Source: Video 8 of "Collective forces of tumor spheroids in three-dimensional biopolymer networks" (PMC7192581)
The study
The authors develop a method to estimate the forces that tumor spheroids exert on a surrounding collagen gel, by tracking gel deformations and comparing them with simulations that assume a spherical source.

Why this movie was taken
It examines direction dependence for one human glioblastoma spheroid (the one in Figure 1d-g; apparently U87, 7,500 cells, untreated) in 1.2 mg/ml collagen with 1 µm marker beads. Right: brightfield images of the equatorial plane; red line, initial spheroid outline; arrows, matrix deformations computed by particle image velocimetry and accumulated from the start (arrow colour scale not given). The red dot is probably the spheroid centroid. Left: synchronized polar plot; each point is the contractile pressure reconstructed from one 5° segment of the deformation field; dashed rings mark 100, 250, 500 and 750 Pa. The printed coefficient of variation describes variation between directions. Glioblastoma spheroids were imaged every 5 min for at least 12 h with a 5x objective; this movie has no clock or scale bar, so its exact duration is unsure.

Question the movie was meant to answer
How does the reconstructed pressure depend on direction around the spheroid, and how does this change over time?

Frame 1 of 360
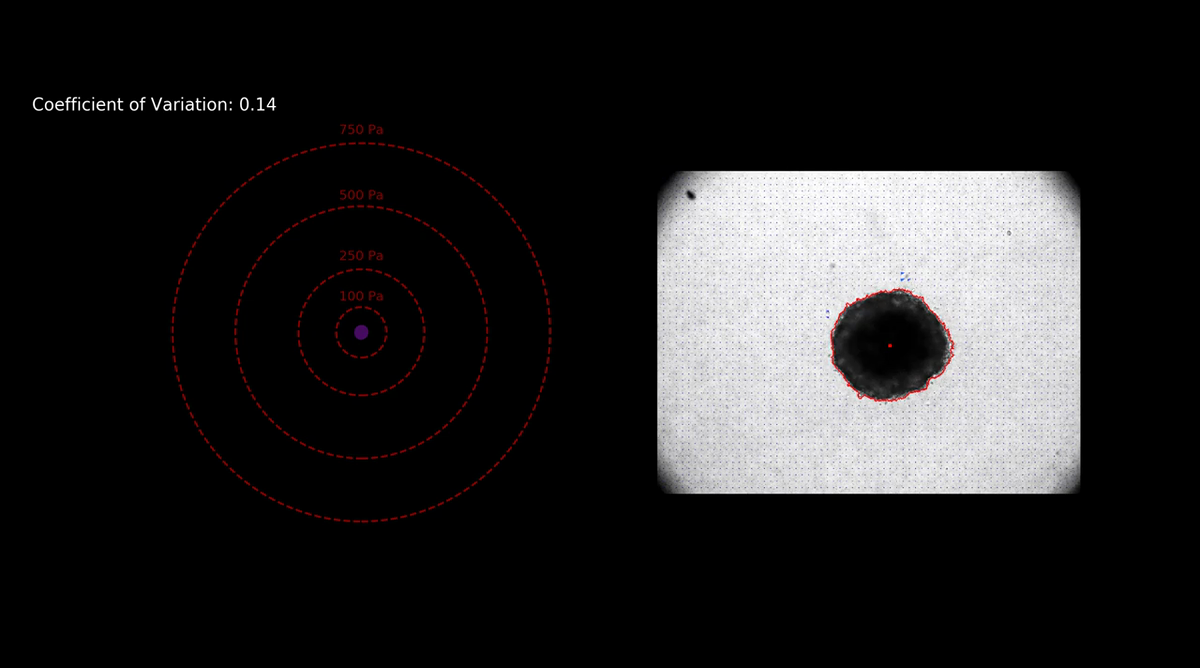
The system is a ball of several thousand human glioblastoma cells, held together by cell-cell adhesion and embedded in a soft network of collagen fibres. In such spheroids, cells at the surface generally grip the fibres through integrins and pull with actomyosin, so their summed tension draws collagen inward. Collagen stiffens when fibres are stretched and buckles under compression, which lets the pull reach far into the gel. The marker beads let that displacement be tracked, and the experiment asks whether the collective pull is equal in every direction, converting each 5° sector of gel displacement into a contractile pressure.

At this point the cells have put almost no measurable load on the matrix. The spheroid is compact, opaque and slightly oval, fills its initial outline, and shows no cells invading the gel. The sector pressures sit together close to zero, well inside 100 Pa, and the displacement field is nearly blank apart from a few small arrows near the upper margin, which are probably tracking noise or local settling. The low coefficient of variation, 0.14, therefore says little yet about symmetric pulling, since there is hardly any pull to compare. Because displacements accumulate from the start, this is the reference state, and any tension already stored in the gel would be invisible.

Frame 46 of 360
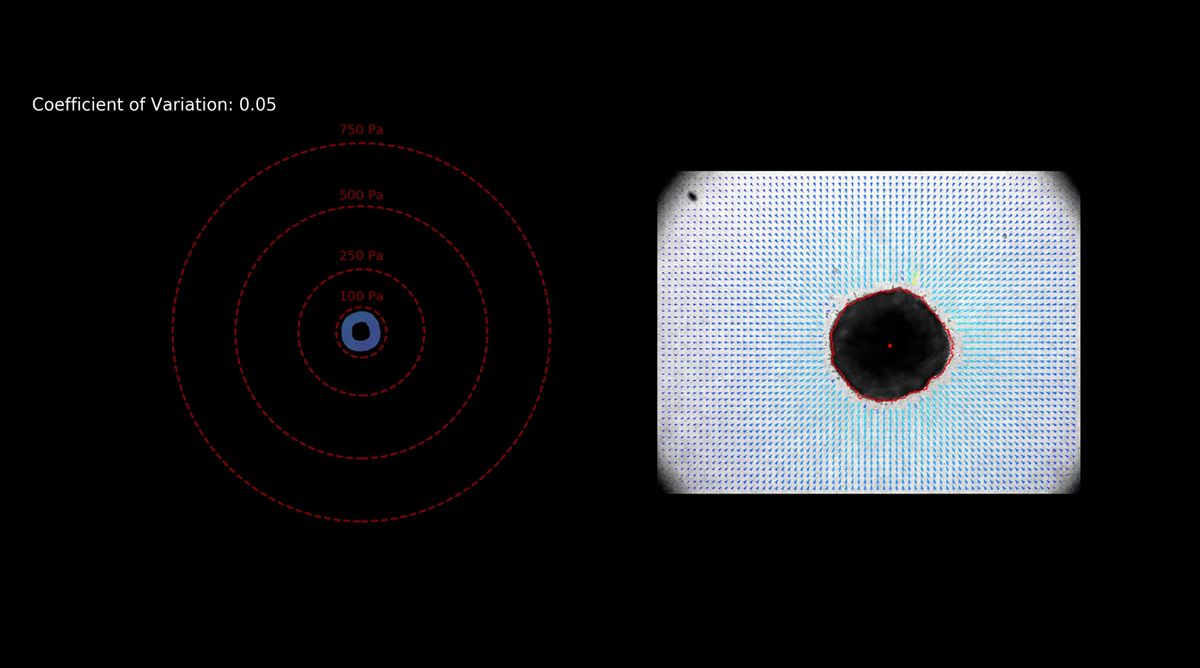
The tumour cells have begun pulling on the collagen together, with nearly equal strength in all directions. After a lag with almost no gel movement, a radial displacement field appears around the whole spheroid by about frame 23. It then grows quickly, strongest near the surface and weakening outward, but already reaching the edges of the field. The sector pressures rise together to roughly 50–65 Pa, fastest just after the lag. The lag probably reflects surface cells forming integrin adhesions and engaging actomyosin before their pull outweighs tracking noise.

The coefficient of variation falls from 0.14 to about 0.05 early in the rise and stays near there, so the symmetry is now meaningful: many cells share the load, and the slightly oval shape adds little directional bias. The larger arrows near the upper margin persist but stay local, without a matching pressure peak, suggesting a tracking artefact or a local disturbance.

The dark body still fills its initial outline, and no fringe of projections surrounds it. Only at the upper left do a few small, cell-sized dark bodies lie just outside the rim from about frame 36, and one begins to move away from it by about frame 46. Gel movement therefore starts before the first sign of cells leaving, the order also reported for fibrosarcoma spheroids in collagen, where large contractile forces precede invasion [PMC4791242].

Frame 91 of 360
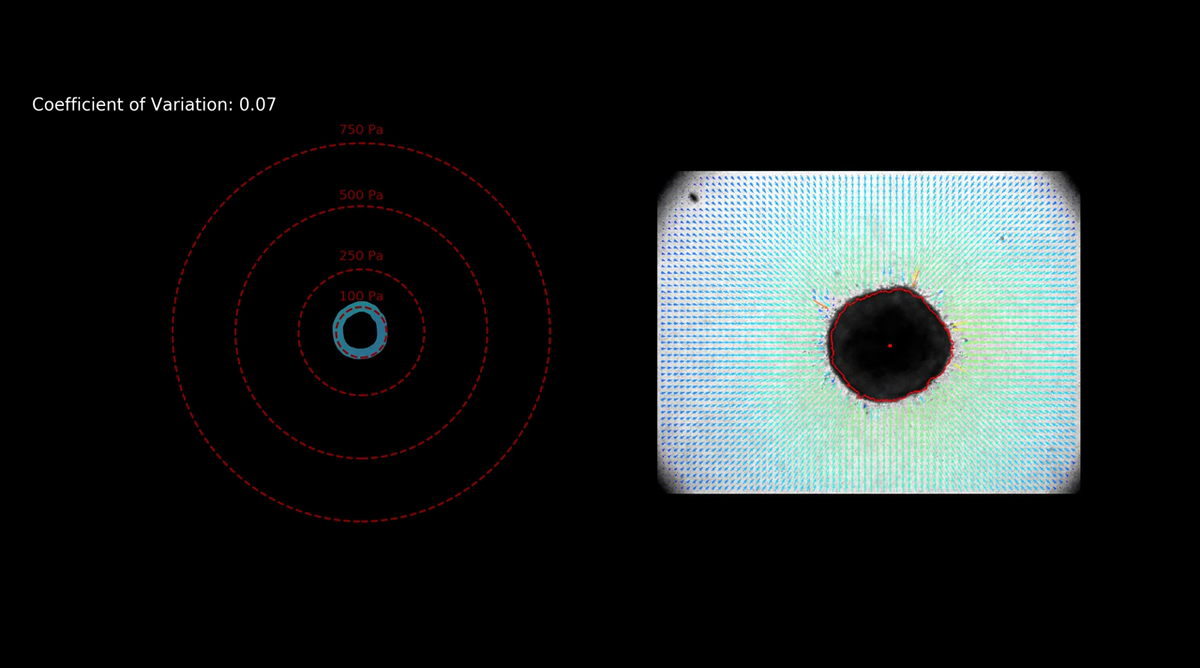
The glioblastoma cells keep reeling in collagen from all sides. The reconstructed pressure climbs without a jump from roughly 55 Pa to about 80–100 Pa, but more slowly than in the first burst after the lag. Inward displacement strengthens throughout the field, including far from the surface, consistent with tension carried along stretched, aligned fibres. More surface cells engaging or stronger adhesions could sustain the rise, while a stiffening matrix or a nearly complete recruitment of rim cells could explain its slowing.

The tumour body does not shrink as the gel moves in; it begins to swell. Its dark edge now sits slightly outside the initial outline, especially at the upper left, and the dark area exceeds that outline by about 7%. Short projections roughen the surface, so cells are probably spreading along the fibres they pull on. Small cell-sized bodies also move out from the upper-left rim and, from about frame 75, from the right rim, probably the first single cells to leave. The displacement arrows become disordered along their paths, so this is disturbed tracking rather than local pull.

Directional variation rises only from 0.05 to 0.07, with slightly higher plotted pressure toward the upper side. The large isolated arrows, including a new one at the upper left, remain local, so pulling is still nearly isotropic.

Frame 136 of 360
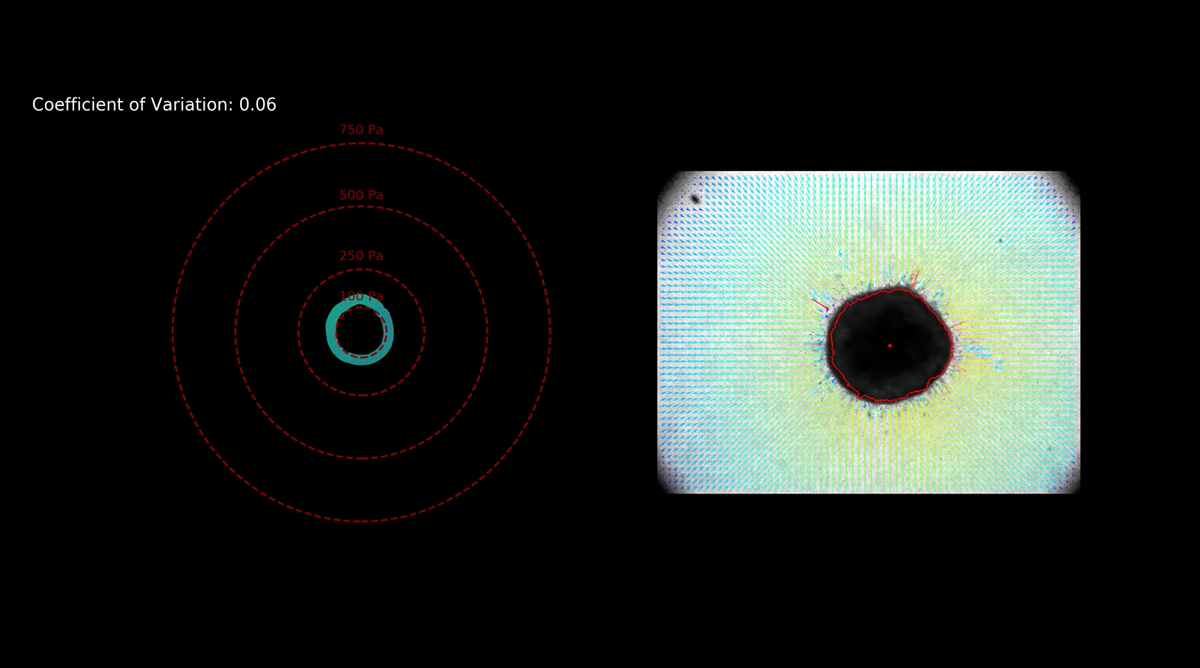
The glioblastoma cells keep adding contractile load, slightly more slowly than before. Sector pressures climb from about 80–100 Pa to about 105–130 Pa, and collagen displacement grows right out to the field edges. The absence of a plateau suggests that actomyosin tension is still outpacing any relaxation of the gel.

Invasion advances alongside the pull. The fringe of short radial projections is denser, and the dark body now exceeds its initial outline by about a tenth in area. On the right flank a cell-sized dark body separates from the rim and travels outward by roughly half a spheroid radius, against the inward movement of the gel. It is probably a single glioblastoma cell that has detached. The disordered arrows on that flank follow its path, so they mark a moving cell upsetting the bead tracking rather than a local pull.

Directional variation stays at 0.06–0.07, so all sides strengthen together. Plotted pressure is slightly higher toward the upper left, yet displacements are larger on the right and below. The two profiles match closely if the plot's axes are swapped, so plot and image are probably shown in different orientations. The small bias should not be assigned to cells on the upper left.

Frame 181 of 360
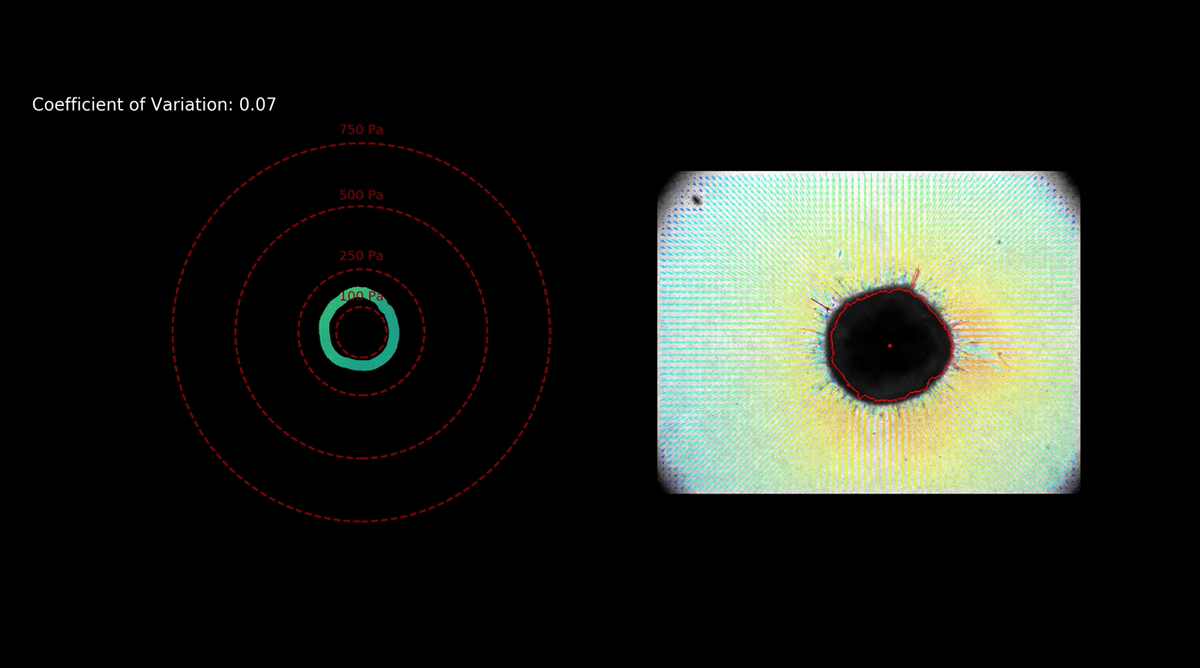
The glioblastoma cells keep tightening their hold on the collagen without pause. Sector pressures rise smoothly from about 105–130 Pa to about 130–165 Pa, with no jump or relaxation. Because displacement is cumulative, the continuing rise means that surface cells are still reeling in fibre faster than the network slips back.

Directional variation stays at 0.06–0.07, so the sectors scale up together, as expected if many cells share the load. The weak bias also persists: plotted pressure is highest toward the upper left, whereas gel displacement is greatest to the right and below. In a breast cancer spheroid from the same study, plotted pressure and displacement line up directly, so the plot does not follow the direction of pull. Here they still coincide only after the plot's axes are swapped, which makes a display mismatch likely. The stronger side is then probably the right and lower one, where the gel moves most.

The fringe of radial projections looks slightly longer, and the dark body continues to widen slowly, so cells are probably extending along taut fibres as they pull. The body that left the right flank now stays about three quarters of a spheroid radius from the rim, and disordered arrows remain along the track behind it.

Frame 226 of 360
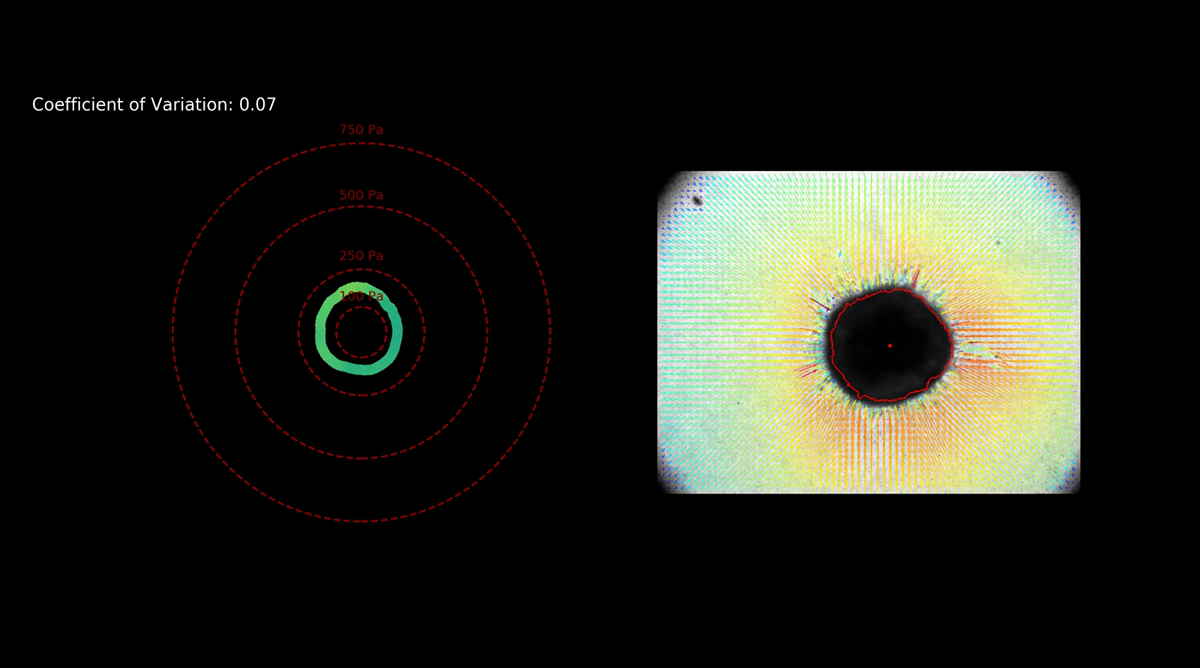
The glioblastoma cells are still adding tension, but more slowly. Sector pressures rise from about 130–165 Pa to about 140–180 Pa, a smaller gain than in earlier intervals, and the displaced zone of collagen widens on every side. The curve is bending without reaching a plateau. Perhaps most surface cells are now engaged, or the stretched collagen has stiffened enough that the same actomyosin effort reels in less fibre. Slow matrix creep could also contribute, and these frames cannot separate the three.

Directional variation holds at about 0.07 although the load has nearly tripled since frame 46, so differences between sectors grow in proportion to the pull, and no side has taken over. Plotted pressure still peaks toward the top and left while displacement is largest below and to the right, again as expected if plot and image are shown in different orientations.

A few oversized arrows appear at the lower-left fringe, where projections are present. They probably mark cells or rearranging fibres disturbing the tracking, since no separate pressure spike accompanies them. Around the whole rim, recorded displacement is now lower in the band of projections than in the gel just outside it, probably because cells have entered the tracked patches. The dark body has grown to about 15% more area than its initial outline, and the detached body on the right flank holds its distance while the surrounding gel moves inward.

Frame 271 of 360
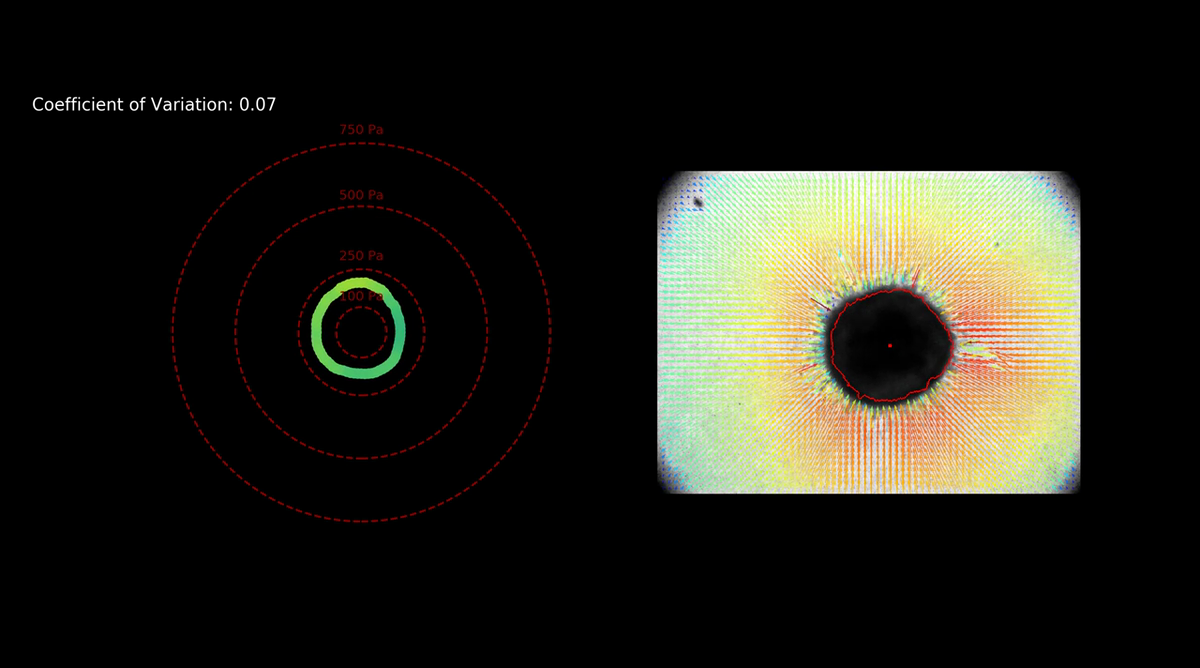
The glioblastoma cells are still tightening the collagen, at about the same reduced pace as in the last interval. Sector pressures rise gradually from about 140–180 Pa to about 155–200 Pa, and strong displacement spreads further from the surface, most clearly to the right and below. The matrix therefore still shows no net relaxation, and the system has not reached a steady state. Because the dark body does not shrink but continues to widen slightly, the gel is probably being reeled in by cells at the rim, rather than by compaction of the whole spheroid.

The gap between the strongest and weakest sectors widens slightly in pascals, but the coefficient of variation stays at 0.07. The existing bias is being scaled up, with no sign of a local group of cells taking over. The oversized arrows at the lower-left fringe are reduced to one, which favours disturbed tracking there over a lasting local pull.

Fine projections persist around the rim, and slightly more fringe shows below. The detached body on the right flank drifts slightly back toward the spheroid and fades, perhaps as it leaves the focal plane or is carried in with the gel. No further cell is clearly seen to leave.

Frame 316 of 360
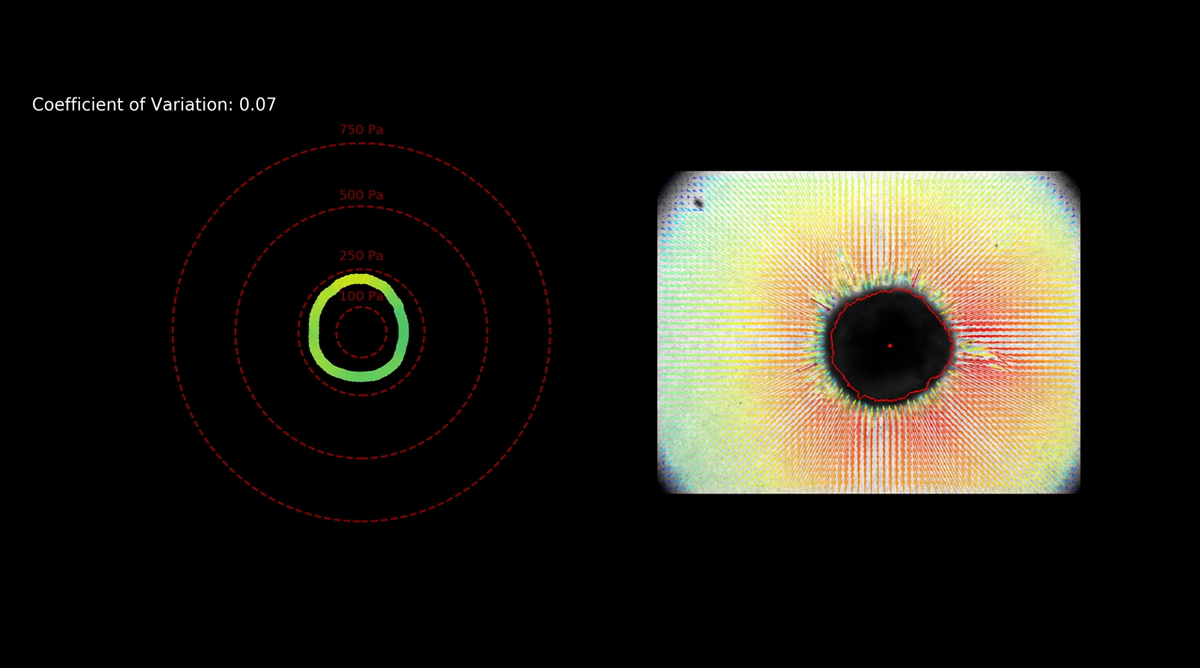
The glioblastoma cells keep loading the collagen at a similar or slightly lower pace. Sector pressures creep from about 155–200 Pa to about 165–215 Pa with no step, pause or relaxation, and the strongly displaced zone extends further into the gel, again mostly to the right and below. At such slow speeds cell pull and gel resistance probably balance at every moment; what is missing is a steady state.

Because pressure is inferred from cumulative deformation, slow fibre rearrangement or creep under constant pull could also appear as rising pressure, so part of this late gain may not be new actomyosin force.

Directional variation stays at 0.07, and the weakest and strongest sectors rise by a similar fraction. The same shallow bias is retained, as expected if load is shared around the whole rim. The short projections persist without any new detachment that can be seen, and the isolated body on the right flank is no longer visible. The dark body has almost stopped widening, at nearly a fifth more area than its initial outline.

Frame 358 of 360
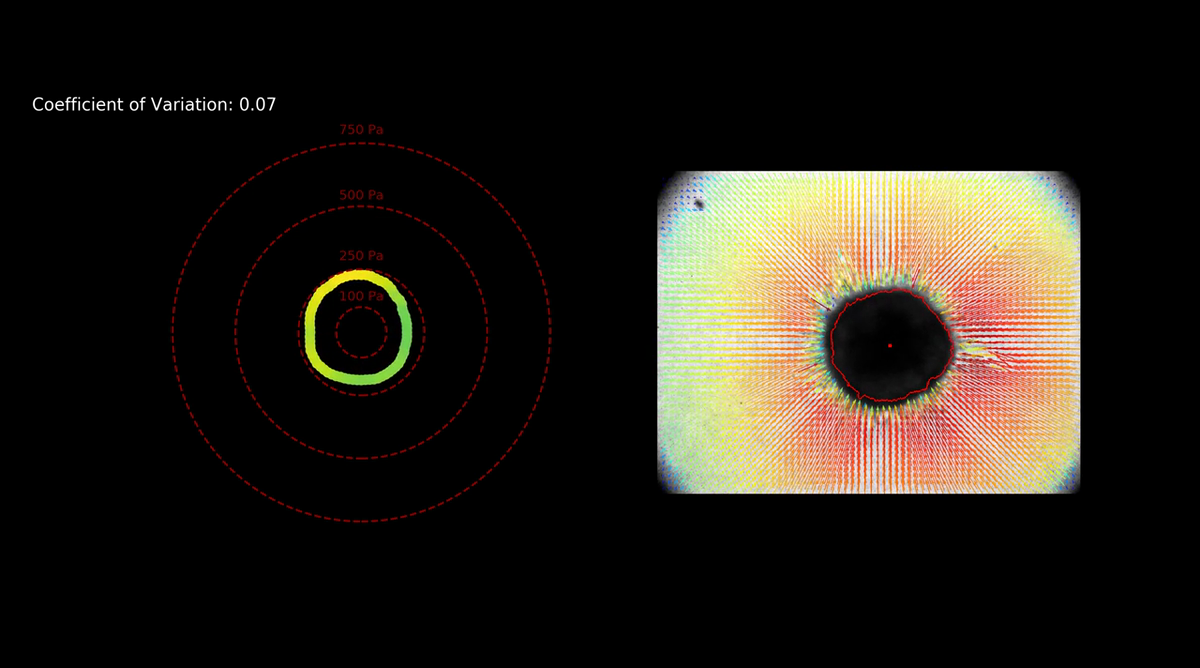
The glioblastoma cells are still adding load as the movie ends. Sector pressures rise gradually from about 165–215 Pa to about 180–230 Pa, and the strongly displaced collagen extends further, again mainly to the right and below. The system reaches no plateau, although creep may still account for part of this late gain.

Directional variation touches 0.08 and returns to 0.07, too small a change to mean that one side is taking over. Since frame 46, pressure has grown about three and a half times while variation has stayed at 0.05–0.08, so for this spheroid a spherical source is a reasonable approximation in the imaged plane. That does not prove that individual cells pull equally: each sector probably averages many cells, and the connected fibre network blurs local differences, which fits the smooth change between neighbouring sectors. The shallow bias persists. It still opposes the displacement pattern as drawn but matches it closely once the plot's axes are swapped, so the gel probably yields most where pressure is highest.

The rim keeps its projections, and the displacement recorded among them stays lower than in the gel just outside. No new cell is clearly seen to detach. The dark body shows no further growth, remaining nearly a fifth larger in area than at the start.

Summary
The glioblastoma spheroid works as one collective contractile source. Cells at its surface probably grip collagen through integrins and pull with actomyosin, and the connected fibres carry that tension far into the gel. The movie has no clock, but it steps through about 144 images, so at one per 5 min it spans about 12 h, or roughly 2 min per frame.

At frame 1 the accumulated load is near zero by definition. After a short lag, a radial inward displacement field surrounds the spheroid by about frame 23. Sector pressures reach roughly 50–65 Pa at frame 46, 80–100 Pa at 91, 130–165 Pa at 181, 155–200 Pa at 271 and 180–230 Pa at 358. The rise is fastest just after the lag and slows gradually from then on, with no plateau or net relaxation. Stretched collagen may be resisting more strongly, or recruitment of pulling cells may be nearing completion, while matrix creep may contribute to the late gain.

By frame 91, short projections roughen the rim, probably cells beginning to invade. A few cell-sized bodies leave it early, most clearly one that moves out from the right flank between about frames 75 and 145. The dark body does not shrink: it widens to nearly a fifth more area than its initial outline, with almost no growth after frame 316.

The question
The reconstructed pressure depends only weakly on direction. The initial coefficient of variation, 0.14 at frame 1, means little because almost no load exists. It drops to 0.05 by frame 46, then stays at 0.05–0.08 while pressure grows about three and a half times (frames 91, 181, 271, 358). The sectors therefore rise nearly in proportion, and a shallow bias, plotted toward the upper left, persists without any side taking over.

The movie answers this clearly for this spheroid in its equatorial plane. It answers only partly why. As drawn, the bias lies opposite the largest gel displacements, but the two profiles match closely if the plot's axes are swapped, so plot and image are probably shown in different orientations. Smooth fibre coupling could also hide differences between individual cells. Out-of-plane directions are untested here.

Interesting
1. The gel moves inward while the tumour body widens. Another U87 spheroid of the same study, filmed without arrows, also widens over 12 h. Rim cells may reel fibres in, spread outward along them and accumulate collagen around themselves, without compacting the spheroid. The widening is fairly certain, although edge blur may add to it; the mechanism is a guess. Test: image labelled collagen and nuclei in 3D, with and without blebbistatin.

2. Displacement is greatest to the right and below throughout most of the movie. The pattern is clear, its cause is not. If the plot is indeed displayed with swapped axes, the pressure bias is simply this same pattern. Uneven gel stiffness, slow translation, stage drift or a slightly stronger side are candidates. Test: check the angle definition, track distant beads and the spheroid's position, and map local stiffness.

3. Disordered tracking beside the right flank follows the path of the body that leaves the rim, and stays in the cumulative arrows after the body has stopped and faded. It is probably a single invading cell, moving against the inward flow of gel without any narrow pressure peak. That it moves outward is clear; its identity is not. Test: sparse fluorescent labelling of cells with collagen reflection imaging.

